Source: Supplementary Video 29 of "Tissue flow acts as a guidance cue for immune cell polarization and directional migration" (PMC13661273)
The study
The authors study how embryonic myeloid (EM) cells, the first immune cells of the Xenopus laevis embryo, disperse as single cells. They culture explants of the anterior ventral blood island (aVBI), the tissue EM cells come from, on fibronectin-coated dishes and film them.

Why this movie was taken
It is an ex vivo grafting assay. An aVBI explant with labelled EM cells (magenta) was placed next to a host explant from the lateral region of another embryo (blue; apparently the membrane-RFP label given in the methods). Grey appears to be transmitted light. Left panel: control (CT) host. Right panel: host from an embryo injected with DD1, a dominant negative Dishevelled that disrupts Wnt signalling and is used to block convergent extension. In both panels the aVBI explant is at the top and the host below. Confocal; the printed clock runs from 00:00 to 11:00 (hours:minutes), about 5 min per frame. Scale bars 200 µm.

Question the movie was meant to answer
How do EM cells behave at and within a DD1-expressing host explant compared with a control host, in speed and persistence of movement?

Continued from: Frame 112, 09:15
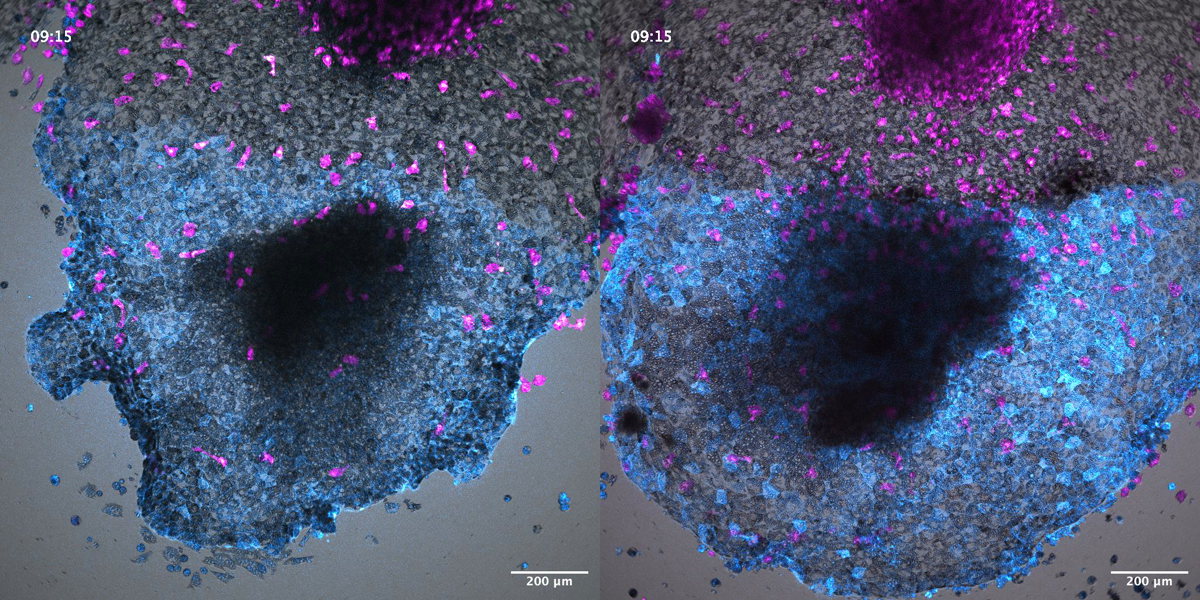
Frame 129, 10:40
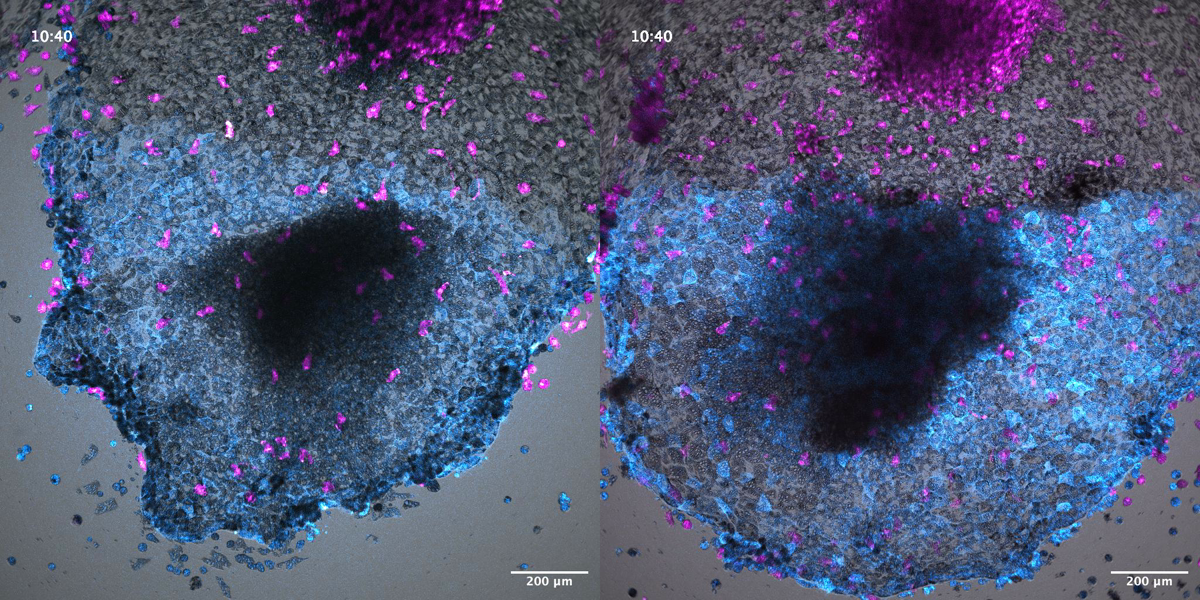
EM cells are now collecting just outside the control host's free edge. The two or three bodies already there become a loose file of roughly half a dozen. Around 09:45 several cluster inside the nearby margin, then some reach the edge and appear beyond it by 10:25. The margin pulls back at the same time and the side lobe folds into the sheet, so active exit and passive exposure probably both contribute. The earlier pair barely leaves the edge, which fits poor guidance or traction on bare substrate, or lingering attraction to tissue. Other control EM cells emerge past the core and gather near the distal margin, while two at the border keep processes pointed hostward for about an hour without clearly entering.

In the DD1 pairing, the queue thins further as EM cells occupy both flanks. Several crowd together on one flank, and another clump forms before the border, possibly through contact or local trapping. Many DD1 invaders look compact and scattered, but shape alone does not establish lower persistence.

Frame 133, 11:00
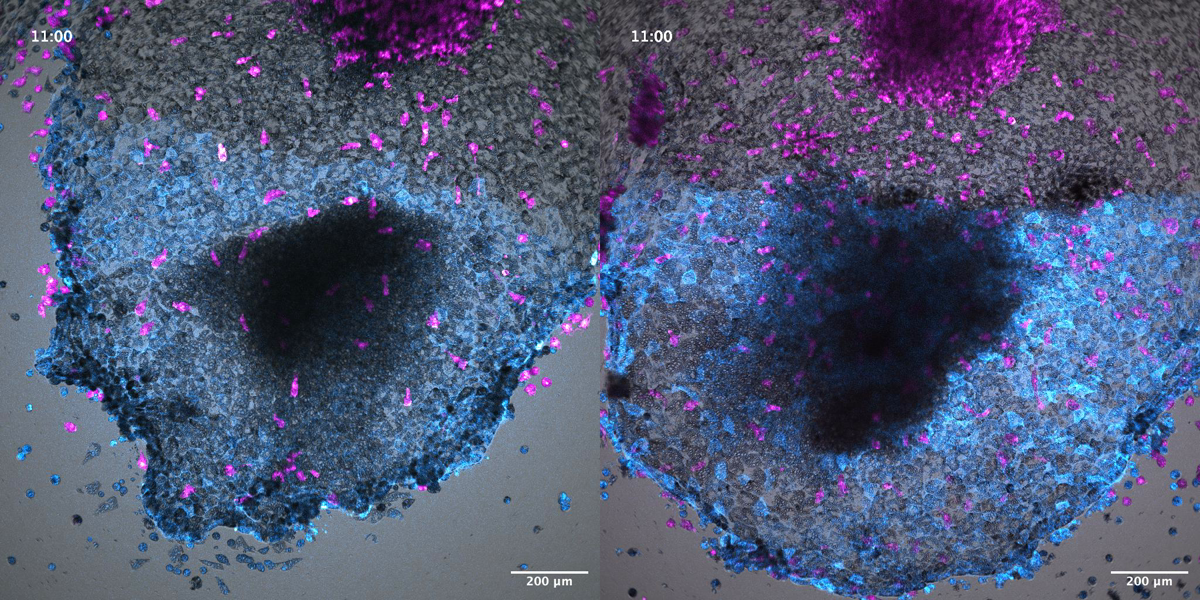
EM cells are still crawling vigorously at the end, and in control host several are making steady outward runs. One just past the core covers about 60–70 µm in 20 minutes, near 3 µm/min, lengthening without reversing, and others cover 60–80 µm. At the core's border-side edge, two neighbours diverge, one going along it and the other toward it, so local contacts or gaps probably steer cells more than a shared gradient. A border cell that had seemed held back edges about 60 µm hostward, so its long probing was delay rather than refusal. The file outside the margin still stays close.

In the DD1 pairing, the crowd on one host flank loosens, arguing against lasting entrapment there. The clump before the border, within the aVBI sheet, instead persists and grows slightly, and EM cells around it lie stretched toward it like spokes, as if drawn to a common local signal or adhesive spot; nothing here identifies which. DD1 host therefore admits EM cells and supports motility. Its scattered invaders are no evidence of less directed movement, because they advance at speeds overlapping the control's while unequal supply and hidden cells still complicate the comparison.

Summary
Embryonic myeloid (EM) cells leave the aVBI as individually crawling cells and enter neighbouring tissue in repeated cycles of probing, stretching, gripping and rear release. At 00:00 a few already lie inside each host. By 04:15 they have entered deeply in both pairings and surround the DD1 core. Movement is bursty: cells pause for up to an hour or more, sometimes rounded or holding out a process, then run at roughly 2–4 µm/min. Long runs occur in both hosts: about 330 µm in 85 minutes in control (06:25–07:50) and about 310 µm in 105 minutes in DD1 (05:40–07:25), so direction outlasts changes of shape. The DD1 pairing starts with many more EM cells, which queue densely before the border around 07:50 and then drain inward. EM cells also gather at particular spots, notably around dark material in DD1 tissue at 04:20–04:45. By 11:00 they are spread through both hosts. The host sheets move far less than the EM cells do, so crawling probably drives dispersal, although late margin contraction helps expose cells at the edge. Which host cues guide them remains unseen.

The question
The movie answers this partly. EM cells clearly enter and travel through DD1 tissue (04:15, 07:50, 11:00), so if DD1 blocks host convergent extension as intended, that process is not required for entry or motility. Tracking the EM cells inside each host through the whole movie gives no sign of slower movement in DD1: the median is about 1.9 µm/min in both. Persistence is not visibly lower either: over 30 minutes the ratio of net distance to path length is about 0.7 in control and 0.75 in DD1. The small excess in DD1 should not be trusted, because denser labelling invites identity swaps between neighbours. Unequal EM supply, opaque cores and a floating mass that covered DD1 cells around 04:50–05:50 also limit the comparison. One pair cannot exclude a modest difference, so manually checked tracks from replicates are needed.

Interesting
1. EM cells that pass the free edge tend to stay beside it. Control cells do this from about 06:45 and form files by 10:40; some also lie outside the DD1 margin, from about 05:35 in the notch beside the aVBI explant. Host tissue may offer attraction or better traction. Confidence is moderate, because margin retraction also exposes cells. Varying fibronectin density, or placing a host fragment beyond a gap, would separate these.

2. EM cells converge on local spots. In DD1 host, three meet by 04:45 where dark material gathers and host cells are drawn into radial lines; the dark clump shrinks by 06:25. Another clump grows in the DD1 pairing's aVBI sheet from about 10:20, with EM cells pointing toward it at 11:00, and a looser group gathers inside the distal control margin by 10:40. EM cells may be attracted to dying or extruding cells, or to one another. Confidence is high for the convergence and low for the cause. Death markers, engulfment reporters and focal laser wounds would test it.

3. Single cells lacking EM label gather outside the control host's distal margin, a few from the start, with many spread and elongated by 07:50. Host cells may be detaching and crawling away as the margin thickens. Confidence is moderate for their presence and low for their origin. Nuclear host labelling with lineage and death markers would identify them.

